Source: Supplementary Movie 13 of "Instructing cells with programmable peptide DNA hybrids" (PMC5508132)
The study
The authors attach peptides to a coated glass surface through complementary DNA strands, so that a peptide can be displayed (ON) or removed (OFF) by adding soluble DNA, and test how cells respond.

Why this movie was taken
It is one of two movies (12 and 13) with the same caption, in which two peptide signals are switched independently. Neural stem cells from newborn mouse spinal cord, grown as neurospheres (cell clusters), sit on a surface carrying IKVAV (a laminin-1 peptide) and a peptide mimic of the growth factor FGF-2, each on its own DNA handle. Label-free phase contrast, single panel, 40× lens; no fluorescent marker. The text at top left gives the signal state: the first frame reads "FGF-2, IKVAV OFF", the last "FGF-2 OFF, IKVAV ON (2)". The clock (hours:minutes) runs from 24:00 to 131:48. The caption states one image every 6 min; the file has fewer distinct frames than that implies and many repeats. Scale bar 30 µm.

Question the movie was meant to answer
Do the neurosphere and the cells around it change when either peptide signal is switched, and if so, how and when?

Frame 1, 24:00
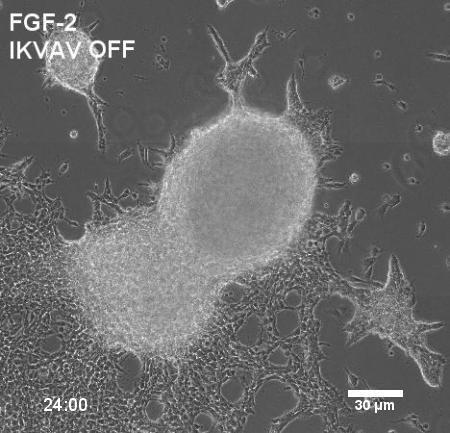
Neural stem cells from spinal cord grow as neurospheres, clusters held together by cell-cell adhesion, probably cadherin-based. When a sphere meets a permissive surface, cells at its rim grip the substrate and crawl out, so its shape reflects a balance between cohesion and adhesion. IKVAV, a laminin-1 peptide, is known to support neural adhesion and process outgrowth, partly through β1-integrins [PMC5829305]. FGF-2 normally keeps neural progenitors proliferating through FGF receptors, and its mimic is meant to engage the same pathway.

At 24:00 the label says OFF for IKVAV but gives FGF-2 no state of its own. In a companion movie whose surface keeps FGF-2 while IKVAV is added and removed, the same two-line form means FGF-2 is displayed, so probably only IKVAV is off here, though both being off cannot be excluded. The caption says the surface presented both peptides, so these cells may have spread on them during the first day, with removal recent. Two large neurospheres touch or are fusing; the upper remains compact, phase-bright at its edge and too thick to resolve single cells, with only short spikes and a few cell chains reaching out. Around the lower one, cells have spread into a dense, interconnected sheet with rounded cell-free gaps. A small satellite sphere extends one long process or chain, and another cluster has flattened into pointed arms. What still holds these cells down could be the coating, serum proteins or matrix they secreted.

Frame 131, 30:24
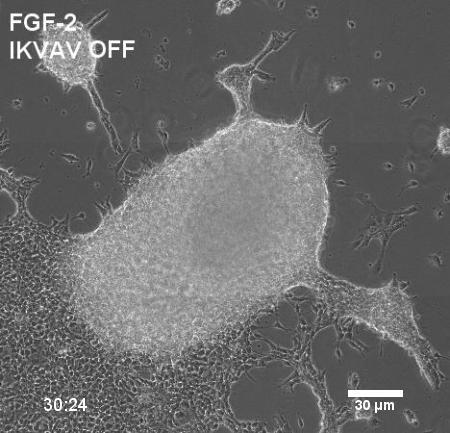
The two large neurospheres are fusing, which settles the earlier doubt over whether they were only touching. The notch between them fills within about three hours, then the joint mass rounds more slowly into one smooth ovoid. This resembles coalescing droplets: cohesive cells rearrange to reduce exposed surface, probably helped by actomyosin tension at the rim. The upper sphere's denser core becomes less distinct and the joint footprint grows by about an eighth, so the mass is also flattening or taking in neighbours.

Cohesion is gaining on adhesion around it. Cell cover in the first 20 µm beyond the rim falls from roughly 60% to 45%, edges draw into smooth arcs between a few anchor points, many short spikes disappear, and the flattened cluster loses its upper arm while remaining tethered by a thick bridge. Beside it, the network opens as gaps merge and cells gather into cords, leaving a small star-shaped group stranded. On the opposite side, the sheet instead closes its holes.

The label does not change, but if IKVAV was removed about when recording began, this is the first response to its loss. A companion neurosphere on an IKVAV-only surface likewise loses its rim outgrowth within hours of OFF. Fusion alone could also pull cells inward.

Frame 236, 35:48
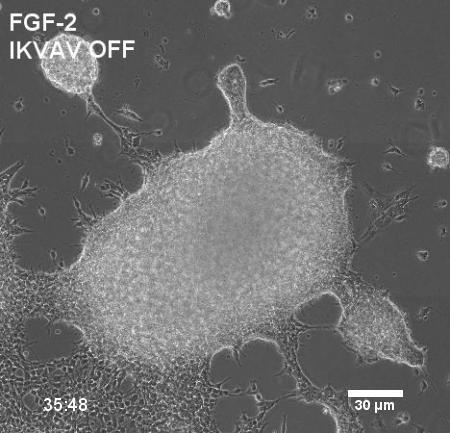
The cells still favour cohesion, but now they also join up. The satellite sphere's chain meets the large mass's rim by about 31:36. The rim then draws out into a point there, suggesting the link bears tension, while the sphere loses its spikes and rounds up. The stranded star-shaped group briefly contracts, spreads again, and reaches the mass with a thin extension by 35:48.

The upper outgrowth loses its arm around 33:00 and becomes a smooth club, apparently leaving a spindle-shaped cell behind. The flattened cluster also shortens and thickens against the mass. In the sheet, thin strands disappear and gaps merge into smooth-rimmed holes, much like a film dewetting, and cell cover close to the rim falls further, from about 45% to a third. Holes now open on the opposite side too, so the closure noted earlier was temporary.

The mass is not simply contracting: its footprint grows by another tenth and its free flank moves outward, probably through continued rounding, flattening or intake of neighbours. With IKVAV off throughout, weaker anchorage plus rim contractility is a plausible cause, but neither is measured here.

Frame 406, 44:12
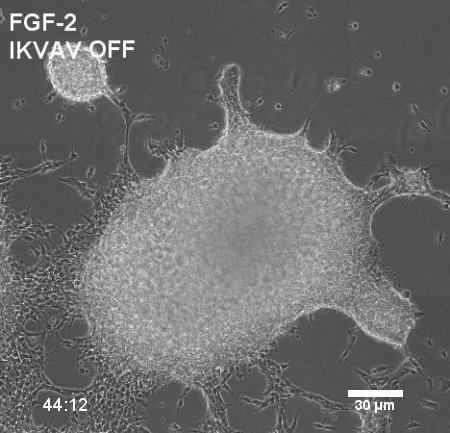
Neighbouring clusters are being incorporated into the large mass, while cells at other edges spread again, so cohesion no longer dominates everywhere. The star-shaped group's thin link broadens from about 37:12 into a pointed bridge as cells of both sides join. By 41:24 this bridge reaches a small, round sphere, which by 44:12 has opened into a spiky, spread group continuous with a taut cord. Contact may supply a cell-covered path or a pull that helps it spread, but timing alone does not prove this.

The flattened cluster shortens into a lobe. The gap beside it shrinks to a sliver by 41:24 and is gone by 41:48, leaving a smooth concave edge, consistent with rim tension. The satellite sphere's chain also thins and straightens.

On the opposite flank, cells progressively fill the large cell-free bay, and rim spikes reappear along the top; overall cell cover near the rim stops falling and begins to recover. With IKVAV still off, these cells can evidently adhere and spread without it, perhaps on secreted matrix, helped by FGF-2-driven motility if that peptide is displayed.

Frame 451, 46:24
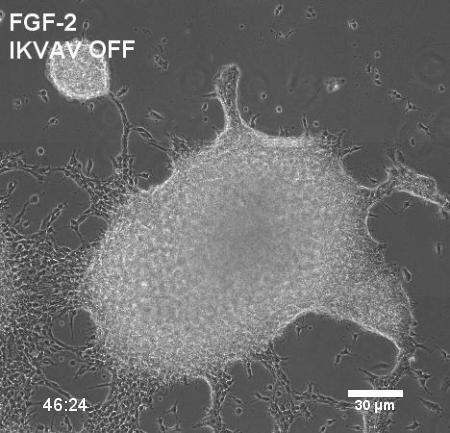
The large mass is absorbing the lobe that was once the flattened cluster. Its cells fill the outer shoulder, mostly by about 45:24, turning the lobe into a broad corner continuous with the mass. The underside stays a smooth arc ending at a cord of cells, as expected if cohesive cells flow together while that anchor resists their pull. The spread star-shaped group also narrows along its cord, so its spreading was partly reversed.

In the adjoining sheet, gains and losses coincide. Cells separate beside the mass, opening rounded gaps there, while elongated cells push into the upper bay and others crowd into a lower hole. A thin strand spans another gap from 44:36 onward, and nearby cells look increasingly drawn out toward the mass, probably under tension. The satellite's chain thickens, and its side branch reaches the spiky rim by 46:24, adding a second link.

IKVAV remains off, yet cell cover around the mass is still slowly recovering, so some renewed spreading does not depend on switching it back on.

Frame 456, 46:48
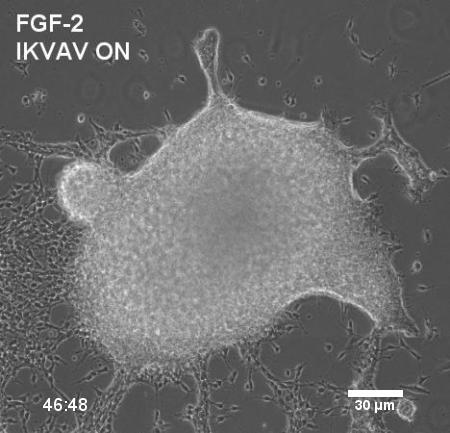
The label now reads FGF-2 and IKVAV on, but the remodelling at the switch is too large for twelve minutes of cell movement. The satellite sphere has left its site, and a round body of similar size sits where its chain met the large mass, already broadly joined to it. It is probably the same sphere. Earlier fusion took hours, so time probably passed unrecorded while the DNA was added; flow or handling could also have carried the weakly held sphere there, though its chain may have reeled it in.

At 46:36, still off, the chain's side branch had already parted from it, so the second link noted earlier was brief. Many top-rim spikes are now gone, the rim is smooth and the club has a narrower neck, suggesting cohesion or tension rather than new spreading. Loose cells are also rearranged, consistent with a time gap. None of this can be credited to the peptides; this frame is better used as the ON baseline.

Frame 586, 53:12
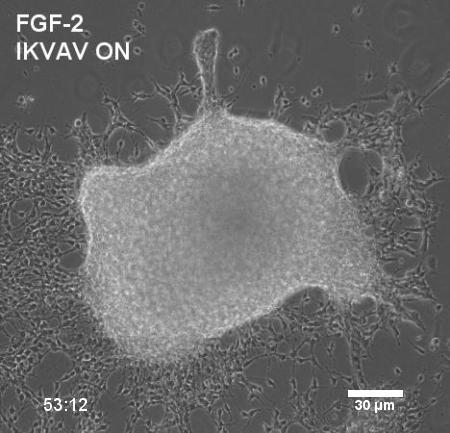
With both signals displayed, cells are now leaving the rim on nearly every side, shifting the balance toward adhesion and migration. The start is modest and local: the flank beside the star-shaped group frays and the group puts out cells by about 48:24. From about 50:00, elongated cells with fine processes emerge along the upper rim and around the club's base, and the star-shaped group grows into a broad network that joins the mass below the old bay, enclosing it as a round hole. Cells also crowd the space beneath the mass, and cell cover within 20 µm of the rim rises from roughly 37% to 54%. Six hours is short for division to supply so many cells, so most probably crawled out.

The mass itself does not spread: its footprint shrinks by about 11%. The suspected satellite sphere flattens into a blunt corner, while that flank and the opposite lower corner draw inward. Outflow of cells and rim tension could both shrink it.

The widespread response fits IKVAV-supported adhesion. If FGF-2 was already displayed, as the label style suggests, IKVAV is the signal that changed; cover was, however, already recovering slowly before the switch.

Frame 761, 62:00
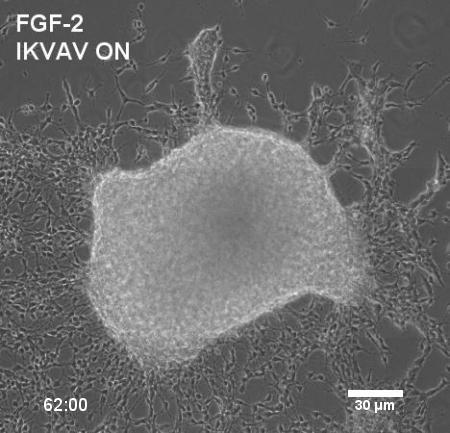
With both signals still on, the mass separates more clearly into two behaviours: its core stays cohesive with a tightened rim, while cells around it keep spreading. Elongated cells close most of the large gaps in the dense sheet and push its free border outward. The once-smooth club grows spikes, and cells gather along its neck, so even this tense outgrowth now has cells gripping the surface.

On the opposite shoulder, the rim draws inward and sharpens. From about 54:48 its contact with the network narrows to a thin bridge between two gaps; cells entering these gaps later divide them with new strands. The network lengthens into a cord, smooth-edged near 59:12 but spiky again by 62:00, suggesting alternating tension and spreading.

The broad outgrowth has now persisted for hours, strengthening the case for a peptide-supported response, though time and secreted matrix could contribute. Migration probably dominates; any proliferation driven by the FGF-2 mimic cannot be measured here.

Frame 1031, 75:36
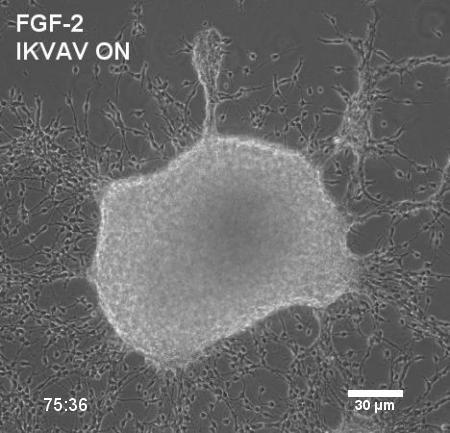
With both signals still on, the surrounding cells shift from forming a continuous sheet to dispersing and bundling into cords. More single cells with fine processes lie beyond the upper rim, and cells at the sheet's free border point outward. Behind them the sheet loosens and gaps reopen, so the closure noted earlier was temporary. Outward migration could thin the sheet, as could cells clumping or detaching.

The flank network is dense beside the mass until about 66:24, then resolves into strands. By 73:12 a taut cord runs from the rim to a neighbouring group above a smooth-edged gap, while the vertical cord's lower end splits into fine tips that barely contact the mass. Below, cells remain as a radiating tuft. Tension along cell-cell contacts probably gathers cells between anchors. The club's neck thins, rethickens and thins again while its head stays spiky.

The mass contracts slightly, keeping a tight rim. Because retraction and gap opening occur here without a switch, similar changes after a later OFF would not by themselves show peptide loss.

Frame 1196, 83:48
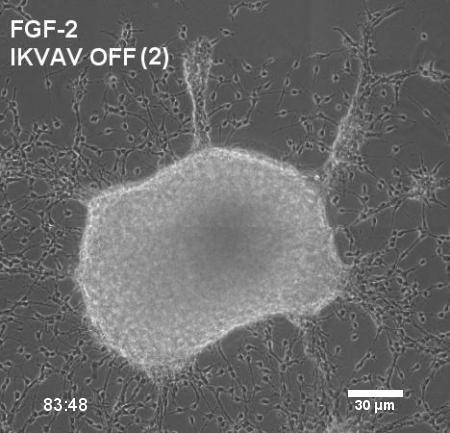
While both signals stay on, the surrounding cells keep trading sheet for cords and single cells, and the mass evens out its rim. The hollow between the club's base and the neighbouring shoulder straightens over several hours, as expected of a cohesive, tense edge, while rounded gaps open just outside it. On the opposite shoulder, the vertical cord gathers its loose cells, becomes smooth on the side facing the mass and rejoins the rim from about 78:12, so its weak contact was temporary. Beneath the mass, cells increasingly align outward from the rim, consistent with migration or tension.

The label still reads on at 83:36 and IKVAV OFF (2) at 83:48, again with no separate state for FGF-2. Across that single step the sheet becomes sparser, the club gets a broader neck and a narrower, looser head, the flank cord's link to the rim weakens, and the view shifts by about 6 µm. Handling, flow or unrecorded time therefore probably contribute. Cells and processes remain spread, showing no wholesale retraction; this is the baseline for the second IKVAV-off period, not yet evidence of peptide loss.

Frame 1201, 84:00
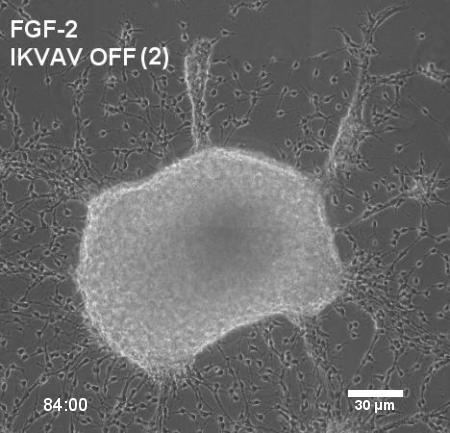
Cell-cell strands around the mass are tightening within about 12 minutes, while the mass itself barely changes. The cord from the spiky neighbouring group loses its loose, branched end and becomes a thin, nearly straight link to the rim. Below it, some cells strung out from the dense fan have gathered back toward the mass, and the gap beneath the fan gains a smooth, curved edge. The club and the vertical flank cord also become smoother-sided and slimmer, though the cord's contact with the rim stays faint.

These cells are probably shortening under actomyosin tension as weaker substrate contacts give way. Removing IKVAV could ease that release, but recovery from handling could also explain it, and similar tightening occurred with the peptides on. Most single cells keep their processes, so adhesion persists at first without displayed IKVAV.

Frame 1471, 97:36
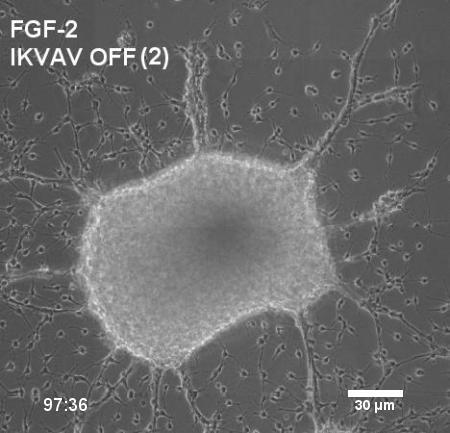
With IKVAV off, cohesion is overtaking spreading around nearly the whole mass, and cells in contact with one another are being gathered into it or into cords. The flank cord shows this best: its loose cells regain broad contact with the rim by 86:12, slide toward it as a clump, and merge into its corner between about 88:24 and 93:00, leaving a thin, taut cord. The dense fan on the lower shoulder shrinks progressively, while the lower tuft and the opposite sheet resolve into a few strands. The spiky neighbour compacts into a clump, and a strand below it loses clear contact with the rim after 95:12. Cell cover within 20 µm of the rim drops from roughly 43% to 29%.

The mass shrinks by only about 5% despite this intake, with corners at cords and straighter or concave edges between, as tension between anchors would produce. Compaction or thickening could explain that; the mass was already shrinking while on, so this is not itself a response to OFF.

The gathering fits weaker IKVAV-dependent adhesion better than the first minutes did. Yet cover began falling and cords formed while on, many single cells keep processes, and the label does not say whether FGF-2 changed too.

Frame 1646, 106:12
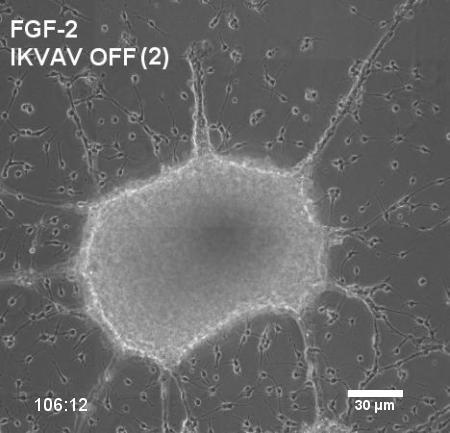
The mass is still reeling in its surroundings with IKVAV off, and it now takes in a whole neighbouring group. The spiky neighbour balls up by about 102:00, slides along its link to the rim and merges by 104:48, leaving a small bump and thin strands. Compaction before travel suggests its cells first lost grip, then cohesion and tension pulled them in.

Cords follow the same logic. The flank cord's side branch folds into it by about 103:24, leaving one straight cable. The club slims, and the network at the opposite shoulder resolves into one taut strand while that corner flattens. Some cords look blurred, so they may be lifting off the glass. Despite the intake, the mass keeps almost the same footprint, so it probably thickens or packs more tightly.

Between cords, the remaining cells are more isolated; many look round, though others keep processes. This sustained loss strengthens the case that removing IKVAV weakens adhesion. Culture age remains a confounder, as does any change in FGF-2, whose state the label leaves open.

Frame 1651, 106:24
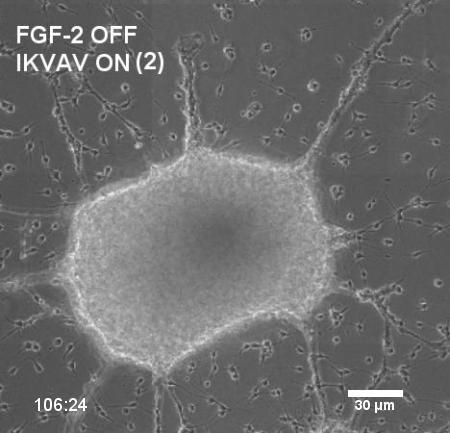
IKVAV has returned and, for the first time, FGF-2 is explicitly labelled OFF, so the cells now face IKVAV without FGF-2. If FGF-2 was displayed until now, as the label style suggests, this is a swap of signals rather than a simple addition. The cells do not yet show a response: the mass keeps its tight, smooth rim without new spikes, its cords remain taut, and many lone cells are still round. Renewed spreading took hours after the earlier ON.

The mass looks larger, but isolated cells and cords on opposite sides have moved apart by the same proportion, about 7% in length, which accounts for all of its apparent gain; this is a change in scale, not growth or spreading.

Some loosely held cells did rearrange. In the sparse network beside the club's base, one cord loses its forked end and now finishes bluntly at a rounded cell, while its neighbour's side branch shortens. The hollow beneath the mass is slightly shallower, perhaps as rim tension redistributes. DNA addition, flow or unrecorded time could explain these changes, so this frame is best used as the IKVAV-only baseline.

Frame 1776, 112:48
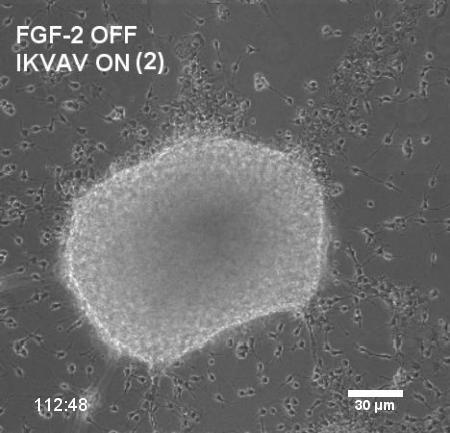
With IKVAV on and FGF-2 off, the cells reverse their gathering: cords held taut for hours come apart into individual cells, and the mass loses its tension-drawn corners. The long flank cord roughens by 107:36–108:36, then frays from its outer part toward the rim, leaving a broad trail of small cells along its former path by 111:36. The club holds its thin neck until about 109:36, then widens at its base into a carpet of cells. Cells then appear along much of the upper rim, mainly in the last hour, while that edge rounds outward, as expected when cords stop pulling.

Renewed grip on IKVAV, probably partly through integrins, could let cord cells spread sideways and outcompete cohesion. The mass responds later, and its concave underside stays smooth. Displayed FGF-2 mimic is evidently not needed for this dispersal. Losing FGF-2 could itself have prompted it here, but a companion neurosphere whose surface carries only switchable IKVAV disperses in the same way at its second ON, so IKVAV's return is the likelier trigger. Many freed cells are small and rounded, so weakened cell-cell adhesion or cell death remains possible.

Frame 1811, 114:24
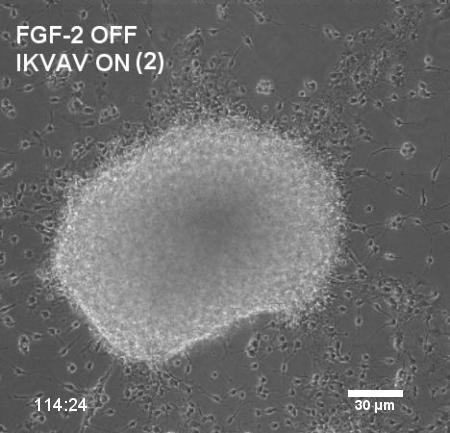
The dispersal now reaches the neurosphere itself: its taut, smooth rim gives way to a rough fringe of small cells and short projections, and the mass spreads outward on several sides. The upper edge roughens first. By about 113:36 the change involves the flank facing the former vertical cord, then by 114:12–114:24 that flank's lower shoulder and much of the opposite flank. The mass moves into the carpet left by the club, so some fringe cells may be overrun rather than newly emerged.

Rim cells probably regain traction on IKVAV while edge tension falls, letting the thick mass flatten. The underside and adjoining lower edge remain largely smooth, so tension persists there. Below that edge, a blurred cord resolves into distinct cells, consistent with its settling back onto the glass.

The fringe favours active spreading, but looser cell-cell adhesion could also contribute. Some outlying clumps round up instead, so the response is not uniform, and cell death remains possible.

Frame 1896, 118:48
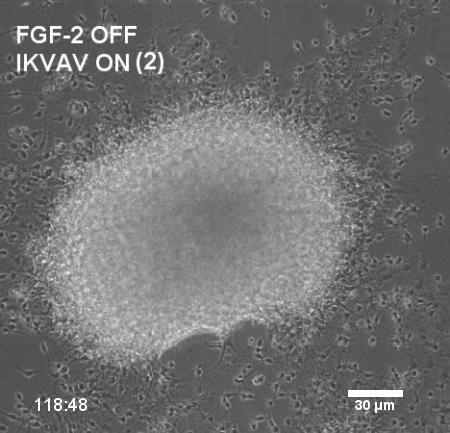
The neurosphere is now wetting the surface around almost its whole perimeter, as the taut edges that were left give way to migrating cells. The lower shoulder stays smooth until about 115:12. Its fringe then closes in from both ends, leaving a small concave notch by 116:36 and none by 117:24. This order suggests that attached cells recruit their neighbours along the rim, rather than the whole edge letting go at once. That flank also moves outward, and cells fan out well beyond the opposite one.

The underside resists longest. One part breaks into short projections from about 116:00, and by 118:00 the rest is two smooth arches meeting at a point. Fine fibres run down from that point by 118:48, as expected of a contractile edge pinned at a new adhesion.

More than twelve hours after IKVAV returned, with FGF-2 still off, this progressive spread favours renewed traction overcoming rim tension. The core remains cohesive, which argues against general disintegration. Many outlying cells are still small and round, so looser cell-cell adhesion or some cell death could contribute.

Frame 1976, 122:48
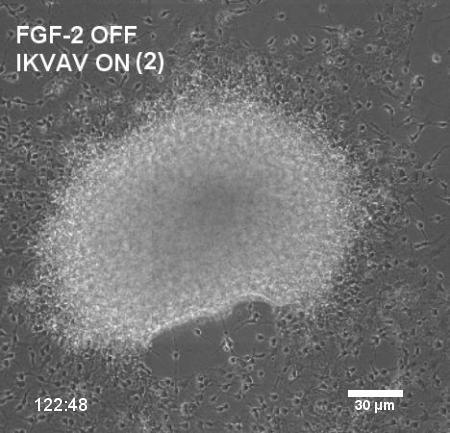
The neurosphere is now spreading unevenly: its upper side keeps advancing while its underside pulls back, as if cells gripping one edge and a contractile rim at the other are shifting the whole mass. The upper fringe extends into a broad peak of small cells. Outlying landmarks barely move, so this is not stage drift.

On the underside, the point pinned between the two arches fails gradually. Its fibres remain at 119:24, the point blunts over the next two hours, and by 122:00 the arches have merged into one smooth edge. That edge withdraws by roughly 10 µm, and its smooth stretch lengthens toward the opposite flank, so the adhesion inferred earlier did not hold and the perimeter was not steadily giving way. Cells left in the gap keep fine processes, suggesting that cohesion with the mass broke while their own grip held.

With IKVAV on throughout, adhesion evidently does not win everywhere; local rim tension, probably actomyosin-based, still can. Traction from the advancing side may also have helped peel this edge.

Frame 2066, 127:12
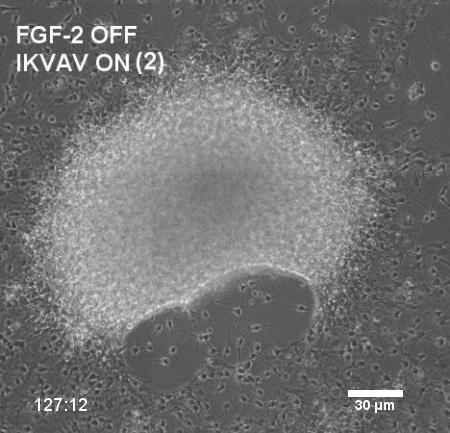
The neurosphere keeps advancing over the top and, more slowly, both flanks while its contractile underside tears further from the carpet, so the two behaviours noted before are now stronger. Gain and loss almost cancel: its footprint grows only about 2% while its centre moves roughly 10 µm toward the top, so it is shifting more than it is spreading. The smooth edge retreats by roughly another 10–15 µm, and the gap lengthens at both ends, fastest toward the flank between about 124:12 and 125:48. Its far border also rounds off and shifts outward on one side. Retreat of both borders suggests a tense, cohesive cell layer opening like a dewetting film, probably under actomyosin tension and pull from the spreading sides.

The edge is pinned again: from 123:36 it divides at a new cusp, sharp by 125:00, with a chain of cells running outward from it.

Several cells now occupy the gap with long, fine processes, so the surface there still supports adhesion. Local loss of IKVAV is therefore an unlikely cause, though these cells could be gripping secreted matrix.

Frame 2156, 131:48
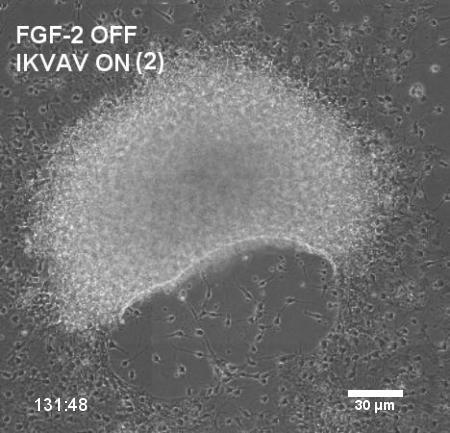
The neurosphere is moving toward its spreading side while its underside lets go again. The smooth edge retreats by roughly another 10–15 µm, and the upper fringe thickens and advances as fixed outlying clumps stay put. Its centre shifts by nearly 10 µm while its footprint stays the same. The lower corner of one flank now draws up too, so translocation, not just flattening, contributes. Upper-side traction and underside contractility probably act together.

The second pin fails like the first: its cusp is sharpest around 129:36, loosens from 130:12, and by 131:48 is nearly smoothed away. Small bright bodies left just outside it suggest that the chain's link to the mass broke, though its cells stay attached.

The gap widens, yet more cells occupy it, many elongated with long processes and some lined up in a chain. They probably include stranded cells and others crawling in.

At the end, IKVAV without FGF-2 has accompanied delayed, broad dispersal, while contractile cohesion persists locally. The companion movie of a second field under the same switches shows the same dispersal and also opens smooth-edged gaps beside its mass, so neither is peculiar to this sphere. Causation remains inferred, and FGF-2's separate role is unresolved.

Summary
A neurosphere's shape reflects a contest between cell-cell cohesion with rim tension, probably actomyosin-based, and cell grip on the substrate. The labels are best read as IKVAV off, on, off and on again, with FGF-2 probably displayed until it is marked OFF at 106:24. With IKVAV first off (24:00–46:36), two large spheres fused, absorbed neighbours and drew the sheet into cords; cell cover within 20 µm of the rim fell from roughly 60% to 30%, then partly recovered. With FGF-2 and IKVAV on (46:48–83:36), outgrowth began locally by 48:24, became widespread from about 50:00 and raised cover above 55% by 56:00, but cover declined again from about 66:00. The core shrank throughout, by about a quarter. With IKVAV off again (83:48–106:12), cells gathered into taut cords and the mass, which took in a neighbouring cluster by 104:48. After IKVAV alone returned (106:24), cords frayed from about 107:36, the rim roughened from about 112:00, and the footprint grew by over a fifth between 112:48 and 118:48. Its underside then retreated while the upper side advanced. IKVAV-supported adhesion, probably partly through integrins, could tip this balance.

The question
Partly answered. Behaviour differed after each switch, over hours: gathering with IKVAV off (24:00–36:00; 84:00–106:12), outgrowth with it on (46:48 versus 53:12–62:00), and dispersal with IKVAV alone (106:24 versus 112:48–118:48). A second field under the same switches (Movie 12) and an IKVAV-only surface (Movie 10) repeat the main pattern, so IKVAV is the likelier driver, FGF-2 is not needed for dispersal, and culture age alone explains it poorly. However, cover began recovering before the first ON and falling before the second OFF, and handling or unrecorded time disturbed the switches. FGF-2's role stays unresolved: the label leaves its early state implicit, and its explicit OFF coincides with IKVAV's return.

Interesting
First, the core behaved oppositely in the two ON periods: it shrank as single cells left at the first and flattened outward at the second. The same happens in Movie 12 and, without FGF-2, in Movie 10, as does the switch from elongated to small, rounded dispersed cells. Missing FGF-2 is therefore not required for either; age, repeated switching, weakened cell-cell adhesion or death could explain them. The difference is secure, the reason open; first ON at a late age, with viability and cadherin markers, would test it.

Second, the neurosphere became polarised under one signal: from 118:48 to 131:48 its centre moved about 25 µm toward the advancing side while its footprint grew only 4%, as its smooth underside retreated and two pinned points failed. Movie 12 opens similar smooth-edged gaps. The movement is clear, the mechanism a guess; traction force microscopy with local myosin inhibition would test it.

Third, after IKVAV returned, cords frayed before the sphere spread, and its fringe closed along the shoulder from both ends (115:12–117:24). Adhesion may propagate between neighbours. The order is fairly secure, recruitment less so; labelled cells and local IKVAV display would test it.

